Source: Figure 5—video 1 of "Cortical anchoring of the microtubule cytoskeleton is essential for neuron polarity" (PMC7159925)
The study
The authors use living C. elegans to ask how microtubules are organised in neurons, working with three proteins: UNC-33 (a CRMP, a putative microtubule-binding protein), UNC-44 (an Ankyrin) and UNC-119.

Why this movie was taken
To see UNC-33 at better subcellular resolution than neurons allow, GFP-tagged versions were expressed ectopically in hypodermal seam cells of anaesthetised L4 or young adult worms. The grey signal is GFP, so it shows where the UNC-33 construct is. There are six labelled panels. Top row: short isoform (GFP::UNC-33S, left) and long isoform with an extra N-terminal part (UNC-33L::GFP, right). Middle row: the same isoforms lacking the C-terminus (ΔC). Bottom row: UNC-33LΔC::GFP in an unc-44(hrt2) mutant (left) and an unc-119(ed3) mutant (right). The clock is min:sec and runs from 00:00 to 00:49. The frame interval is not stated and no scale bar is shown.

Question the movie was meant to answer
Where in the seam cell is each UNC-33 construct found, and does this depend on the isoform, the C-terminus, UNC-44 or UNC-119?

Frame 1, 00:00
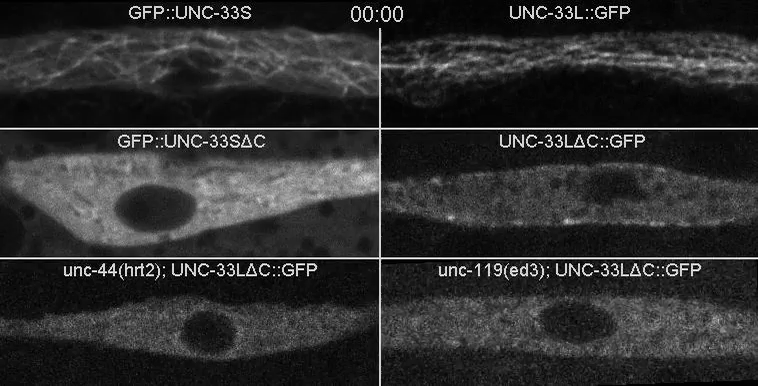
Seam cells are elongated lateral epidermal cells with non-centrosomal microtubules, and their broad cytoplasm makes it easier than in a thin neurite to see whether UNC-33 sits on filaments, at the cortex or in the cytosol. In neurons, UNC-33, UNC-44 and UNC-119 are all known to be needed for microtubule organisation. CRMPs can bind tubulin, and ankyrins typically link proteins to the membrane-associated spectrin skeleton, so the three could together tie microtubules to the cortex. The deletions and mutants test which parts of that link UNC-33 needs.

At this moment both full-length isoforms occupy filaments, most likely microtubules, although no tubulin marker is shown. UNC-33S decorates a crisscrossing network over a cytosolic haze, whereas UNC-33L follows denser, nearly parallel tracks along the cell's long axis, perhaps bundles. Without the C-terminus neither isoform marks clear filaments, which suggests this region is needed for microtubule association. UNC-33SΔC fills the cytoplasm and is excluded from the nucleus. UNC-33LΔC is also partly cytosolic but gathers in a patchy line at the cell edges, so the long N-terminal part probably supports cortical recruitment. In the unc-44 and unc-119 mutants that edge enrichment is not evident and the protein looks diffuse, consistent with both being required. One frame cannot show how stable these pools are.

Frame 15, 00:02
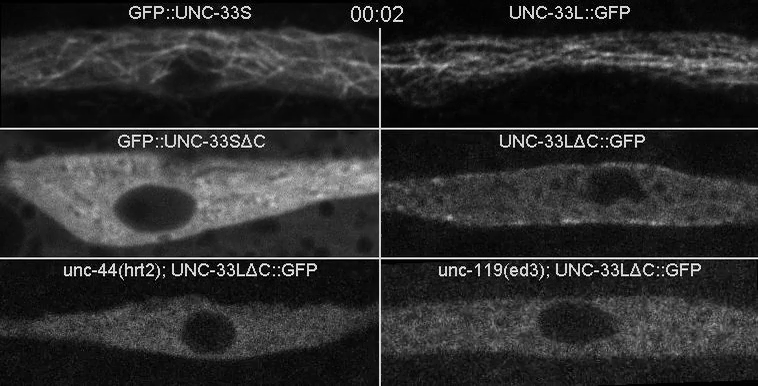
UNC-33 stays in the same compartments over these two seconds, which gives a first hint about how stable each pool is. The UNC-33LΔC patches along the seam-cell edge keep their positions, and their small brightness changes are no larger than frame-to-frame flicker. Free cytosolic protein typically diffuses micrometres within a second, so lasting patches suggest fixed cortical binding sites. Individual molecules could still be exchanging there, which would need photobleaching to test.

The unc-44 and unc-119 mutant cells form no comparable edge patches. Brief bright grains in the unc-119 cytoplasm do not last, as expected for noise or freely moving protein, so the missing edge enrichment is not peculiar to one moment.

The UNC-33S network and the UNC-33L tracks also hold their layout, with no clear sliding or growth. That fits binding along persisting microtubules, though two seconds is too short to rule out slow turnover.

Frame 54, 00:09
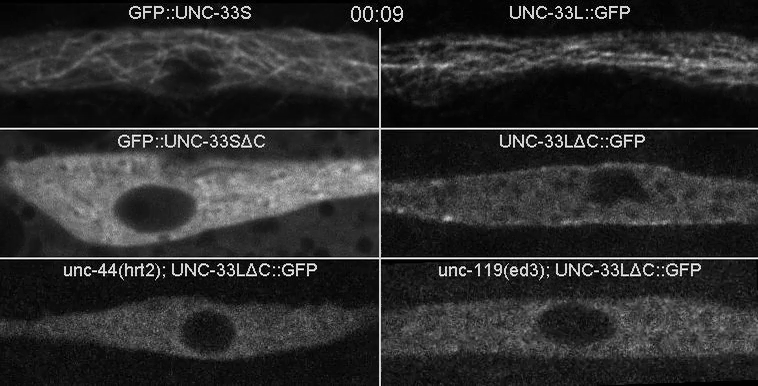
UNC-33 keeps the same compartments over another seven seconds, which strengthens the case for a lasting cortical pool. In the UNC-33LΔC cell, the brightest spot and the main patches along one edge stay in place. They vary in brightness without spreading or travelling, as expected if they mark anchored sites, perhaps within an ankyrin-containing cortex. The rest of the protein fills the cytosol around the nucleus and small dark organelles, so both pools coexist.

The unc-44 and unc-119 mutant cells still build no lasting edge patches, which makes slow, intermittent recruitment on this timescale less likely.

The two full-length isoforms begin to differ. UNC-33L tracks are almost unchanged, so the filaments beneath them are probably long-lived on this scale. The UNC-33S network keeps its main strands, but its finer ones are already altering: a filament end at the far side of the nucleus draws back and then re-extends slightly, and a short transverse strand near one end of the visible cell strengthens. Growing and shrinking microtubules would do this, although changes this small could still come from focus.

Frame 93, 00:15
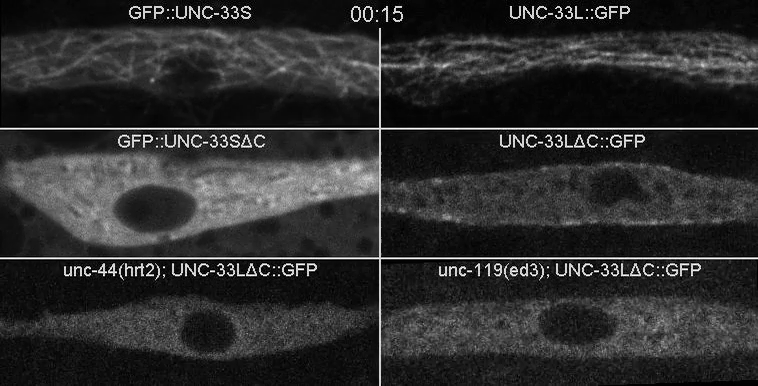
UNC-33S filaments are visibly changing while UNC-33L tracks are not. From about 00:11 a thin UNC-33S strand pushes out from the network into a filament-poor gap beyond the nucleus, and the filament end at the far side of the nucleus also starts to extend underneath it. Steady lengthening from one end is what a growing, UNC-33S-coated microtubule would look like, although no tubulin marker is shown and a filament tilting into focus could imitate part of it. The bright spot on the other side of the nucleus was faintly present from the start, where filaments meet or end, and it strengthens from about 00:10. UNC-33S may be collecting there, or the meeting point may have come into better focus. The spot does not travel, so it gives no evidence of transport. The UNC-33L tracks keep their layout.

In the UNC-33LΔC cell the cytosolic signal looks slightly weaker, while patches along both edges stay in place. Photobleaching or a small focus change could explain the dimming, so it need not mean that protein is moving to the cortex. Persistence of the edge patches still favours local anchoring. The unc-44 and unc-119 mutant cells remain diffuse, with no lasting edge patches.

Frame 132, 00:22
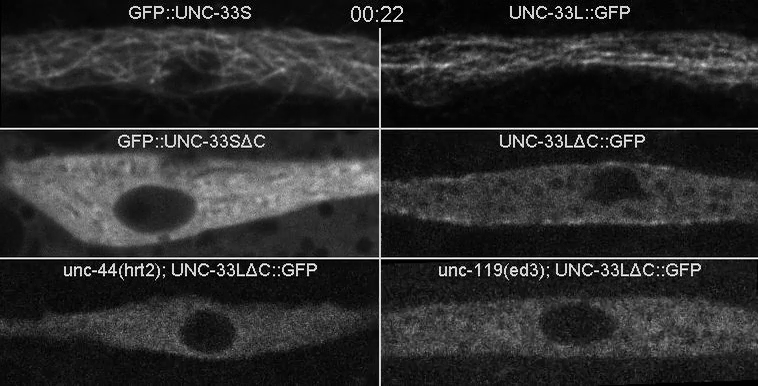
UNC-33S filaments go on lengthening. The thin strand spans the gap beyond the nucleus by about 00:17 and then holds, while the filament passing under the nucleus advances until, by 00:22, it has gained roughly two-fifths of a nuclear length since about 00:11. The older part of that filament stays put while its far end moves, which fits growth at a microtubule tip better than sliding. The spot on the other side of the nucleus stays bright and in place. UNC-33L tracks show nothing comparable.

UNC-33LΔC keeps a cortical pool, but one site in it is mobile. The most prominent cluster, on the edge opposite the nucleus and toward one end of the visible cell, stays in place and dims only modestly from about 00:20. On the other edge, nearly opposite it, a patch glides along the cortex toward the nucleus, covering about a quarter of the local cell width while the nearby cytoplasm moves much less. A stretch of membrane or cortex may be sliding, or an oblique cortical ridge may be shifting through the focal plane. Most other patches keep their positions, so anchoring is firm in most places rather than everywhere.

The unc-44 and unc-119 mutant cells remain diffuse, with no lasting edge enrichment.

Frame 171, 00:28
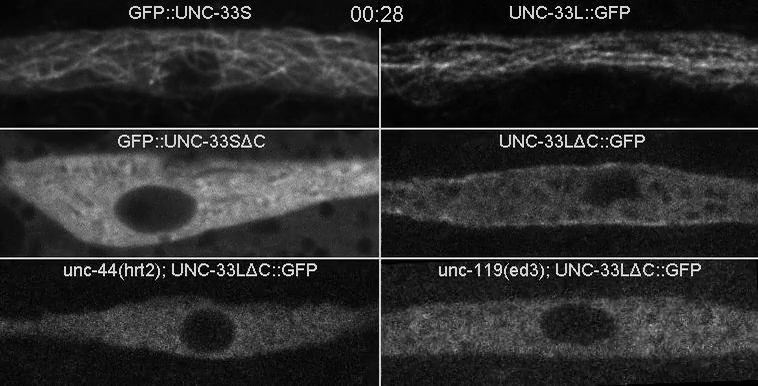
UNC-33S filaments now shorten. The thin strand beyond the nucleus is lost between about 00:23 and 00:25. The filament under the nucleus holds its full length for a few seconds, then from about 00:26 its end draws back, covering most of its earlier gain by 00:28, several times faster than it advanced. Slow extension, a pause and abrupt withdrawal are the signature of microtubule dynamic instability. Rapid unloading of UNC-33S from an intact filament could look similar, but a focus change would not readily move one end while its neighbours stay sharp. The UNC-33L tracks keep their layout, so filaments in that cell appear much more stable.

The UNC-33LΔC cell shifts slightly as a whole near 00:28: GFP-excluding organelles, the nuclear border and edge patches all move a little or blur. The more continuous edge line opposite the nucleus at 00:28 is therefore probably motion or focus rather than recruitment. The patch that was gliding along the nuclear-side edge slows and settles where the outline bends inward, toward the narrower end.

The unc-44 and unc-119 mutant cells remain diffuse, and UNC-33SΔC still fills the cytosol.

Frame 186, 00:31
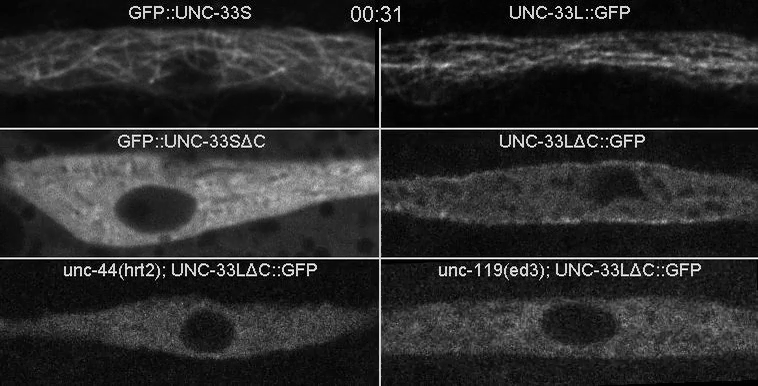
UNC-33S filaments keep turning over. The filament under the nucleus finishes its withdrawal by about 00:30, back to roughly where its extension began, while the short transverse strand near one end of the visible cell, which had faded by 00:28, brightens again from about 00:30. Loss in one place and reappearance in another within the same seconds argues against a single focus change for the whole cell. The bright points beside and beyond the nucleus persist with little change, probably where several filaments meet. The UNC-33L tracks keep their layout.

UNC-33LΔC continues to occupy the cortex in a punctate pattern rather than as a uniform coat. The edge opposite the nucleus, which looked nearly continuous at 00:28, is again a row of separate bright patches by 00:31, and weaker enrichment persists along the nuclear side. This gives no support to new recruitment at 00:28. The nucleus keeps the angular, notched outline it has had from the start, where GFP-containing cytoplasm seems to indent it.

The unc-119 cytoplasm is grainy, with no brightening that lasts and none at the edge. The unc-44 mutant stays diffuse.

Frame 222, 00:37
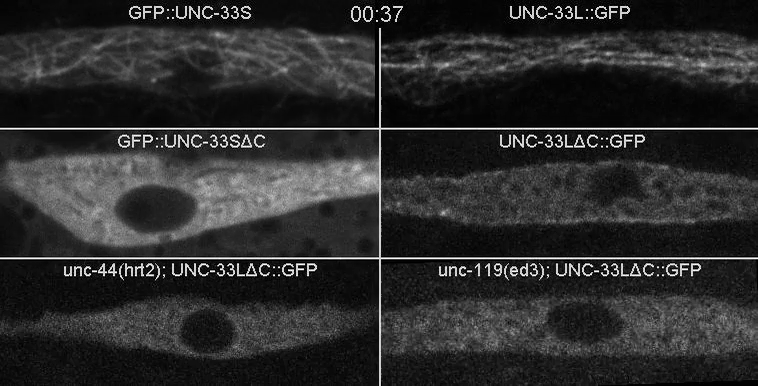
UNC-33S goes on rebuilding its network. The transverse strand near one end of the visible cell stays bright from about 00:32, a second one parallel to it strengthens, an oblique bundle beyond the nucleus becomes more prominent, and the filament under the nucleus slowly begins to extend again. A mixture of regrowth and persisting main strands suggests that some microtubules in this cell are long-lived while others turn over within tens of seconds. UNC-33L tracks still show no such turnover.

UNC-33LΔC keeps its prominent cluster on the edge opposite the nucleus, about as bright by 00:32 as in the opening seconds after a partial dip, so that site has been occupied throughout. The outline near that end of the visible cell now bends inward on both sides, with the cluster at one bend and the patch that had glided along the cortex near the other. A fainter patch becomes distinct close to the cluster, on its nuclear side. The cell's shape or its tilt in the focal plane is therefore changing here, and can shift patches without any exchange of protein.

The unc-44 and unc-119 mutant cells still build no lasting edge pool. The unc-119 cell drifts along its long axis together with surrounding tissue, so its nucleus is not migrating.

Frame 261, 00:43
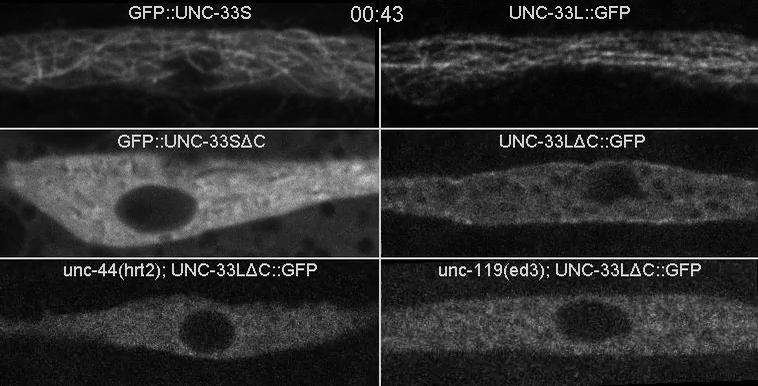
UNC-33LΔC keeps its edge pool, but the longest-lasting bright site now fades. The prominent cluster opposite the nucleus loses much of its signal between about 00:38 and 00:43. The fainter patch next to it brightens and creeps along the cortex toward the nucleus. The two were visible together before the fade, so the first did not simply move to become the second. Local unbinding, sliding cortex or the continuing bend in the outline could each contribute. Edge and cytosol dim slightly and almost in parallel, as bleaching would cause, so there is no sign of net recruitment to the cortex.

UNC-33S continues to remodel. The filament under the nucleus keeps extending, more slowly than in its first advance, while a curved strand over the nucleus lengthens or becomes better defined. The oblique bundle beyond the nucleus stays strong. The persistent point nearby is brightest at about 00:38 and then weaker, as a crossing of several moving filaments might be. The spot beside the nucleus is fainter but still at a filament end or meeting point. The UNC-33L tracks persist.

The unc-44 and unc-119 cells remain diffuse. The unc-119 cell and its surroundings have drifted by about a fifth of a nuclear length since about 00:28.

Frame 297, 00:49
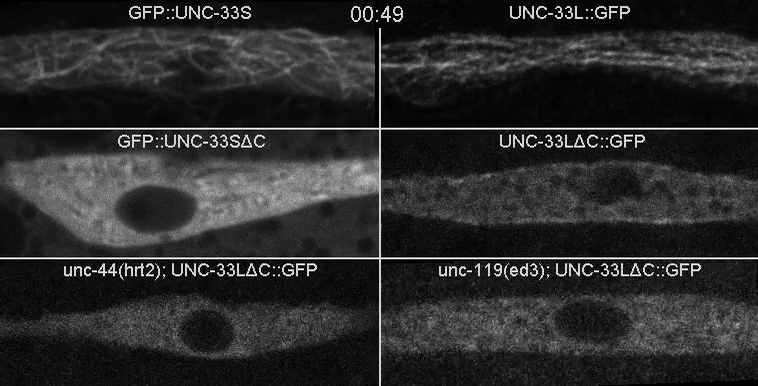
UNC-33LΔC ends the movie still concentrated at both cell edges. The pool as a whole has lasted, but its pattern toward one end of the visible cell is no longer the one seen at the start, and a patch on each edge still creeps along the cortex from 00:43 to 00:49. The unc-44 and unc-119 mutant cells still lack a continuous edge pool; grainy bright areas in the unc-119 cytoplasm at 00:45 and 00:49 lie inside the cell.

UNC-33S filaments have been partly rearranged. The filament under the nucleus is still slowly extending, and the transverse strands and oblique bundle that strengthened from about 00:30 remain, so they are not a last-moment gain in focus. The UNC-33L tracks keep nearly the same layout as at 00:00.

Over 49 seconds, this supports C-terminus-dependent filament association, as for mammalian CRMP2, which loses microtubule binding without its C-terminal tail (PMC5587665), and a cortical pool that needs UNC-44 and UNC-119. UNC-33SΔC shows no such pool, pointing to the long N-terminal part, although its bright cytosol could hide weak edge binding. Each condition is one cell, and the mutants do not test full-length UNC-33.

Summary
UNC-33 occupies three places in these seam cells: filaments, the cell edge and the cytosol. From 00:00 to 00:49, full-length UNC-33S marks a crisscrossing network and UNC-33L marks denser tracks along the cell's long axis, both probably microtubules. UNC-33L tracks barely change. UNC-33S keeps some main strands but remodels the rest: one filament extends under the nucleus from about 00:11, pauses near 00:22 to 00:26, withdraws several times faster by 00:30 and then slowly extends again. A second strand grows out from about 00:11 and is lost by about 00:25. This resembles microtubule dynamic instability. Without the C-terminus, filament labelling is lost. UNC-33SΔC fills the cytosol, whereas UNC-33LΔC is split between cytosol and cortex.

The cortical zone lasts throughout and most patches keep their places for tens of seconds. The brightest cluster persists until about 00:38, with a partial dip, and then fades. A few patches creep along the edge, most clearly from about 00:15 to 00:26, near where the cell outline bends. In the unc-44 and unc-119 mutants, UNC-33LΔC stays diffuse. One working model is that the C-terminal part supports microtubule binding while the long N-terminal part, with UNC-44 and UNC-119, supports cortical attachment. Together they could tether microtubules to the cortex, though the movie does not show such a link directly.

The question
The movie answers this partly: localisation is clear, but mechanism and generality are not. Both full-length isoforms are on filaments, and both ΔC forms lack them, at 00:00 and still at 00:49. In COS7 cells, mammalian CRMP2 likewise loses microtubule binding without its C-terminal tail (PMC5587665). The isoform matters most visibly after C-terminal deletion: UNC-33LΔC lines the edge throughout, roughly 1.5 times brighter than the adjoining cytosol, while UNC-33SΔC shows no edge enrichment, although bright cytosol could hide a weak pool. Continuous edge enrichment is absent in both mutants throughout, so it appears to require UNC-44 and UNC-119. Another movie of this study agrees for UNC-44 in a neuron: bleached UNC-33L barely recovers in nearly three minutes in wild type but partly refills within tens of seconds in an unc-44 mutant. Each condition is one cell, expression is ectopic, no microtubule or membrane marker is shown, and full-length UNC-33 was not tested in the mutants here.

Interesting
1. UNC-33L filaments are more aligned than those of UNC-33S and far more static, while UNC-33S filaments grow and shrink within seconds. The long N-terminal part may tether microtubules to the cortex and so stabilise them, or the UNC-33L cell may simply have more construct, thicker bundles or a different focal plane. I am confident of the difference between these two cells, but have low confidence in its cause. Express both isoforms at matched levels with tubulin and plus-end markers, in wild type and unc-44 mutants, and compare filament lifetimes.

2. UNC-33LΔC patches are mostly fixed, yet a few glide along the cortex and one long-lived cluster fades. Cortex or membrane may slide locally, molecules may exchange at clustered ankyrin sites, or the bending outline may carry patches through the focal plane. Confidence is high that patches shift, low for the cause. Photobleach individual patches and image labelled UNC-44 with a membrane marker in three dimensions.

3. Tissue around the UNC-33SΔC cell carries weak GFP with round, unlabelled bodies, possibly lipid droplets or other organelles in the hypodermis. The signal is about a fifth of the seam cytosol and exceeds that in the seam nucleus. It could reflect expression there, protein inherited when seam daughters fuse with the syncytium, autofluorescence or out-of-focus light. Sharply outlined bodies make blur alone less likely. Confidence is moderate for real signal, low for its source. Test with a promoter-only reporter, photoconversion of seam-cell protein and a lipid-droplet marker.

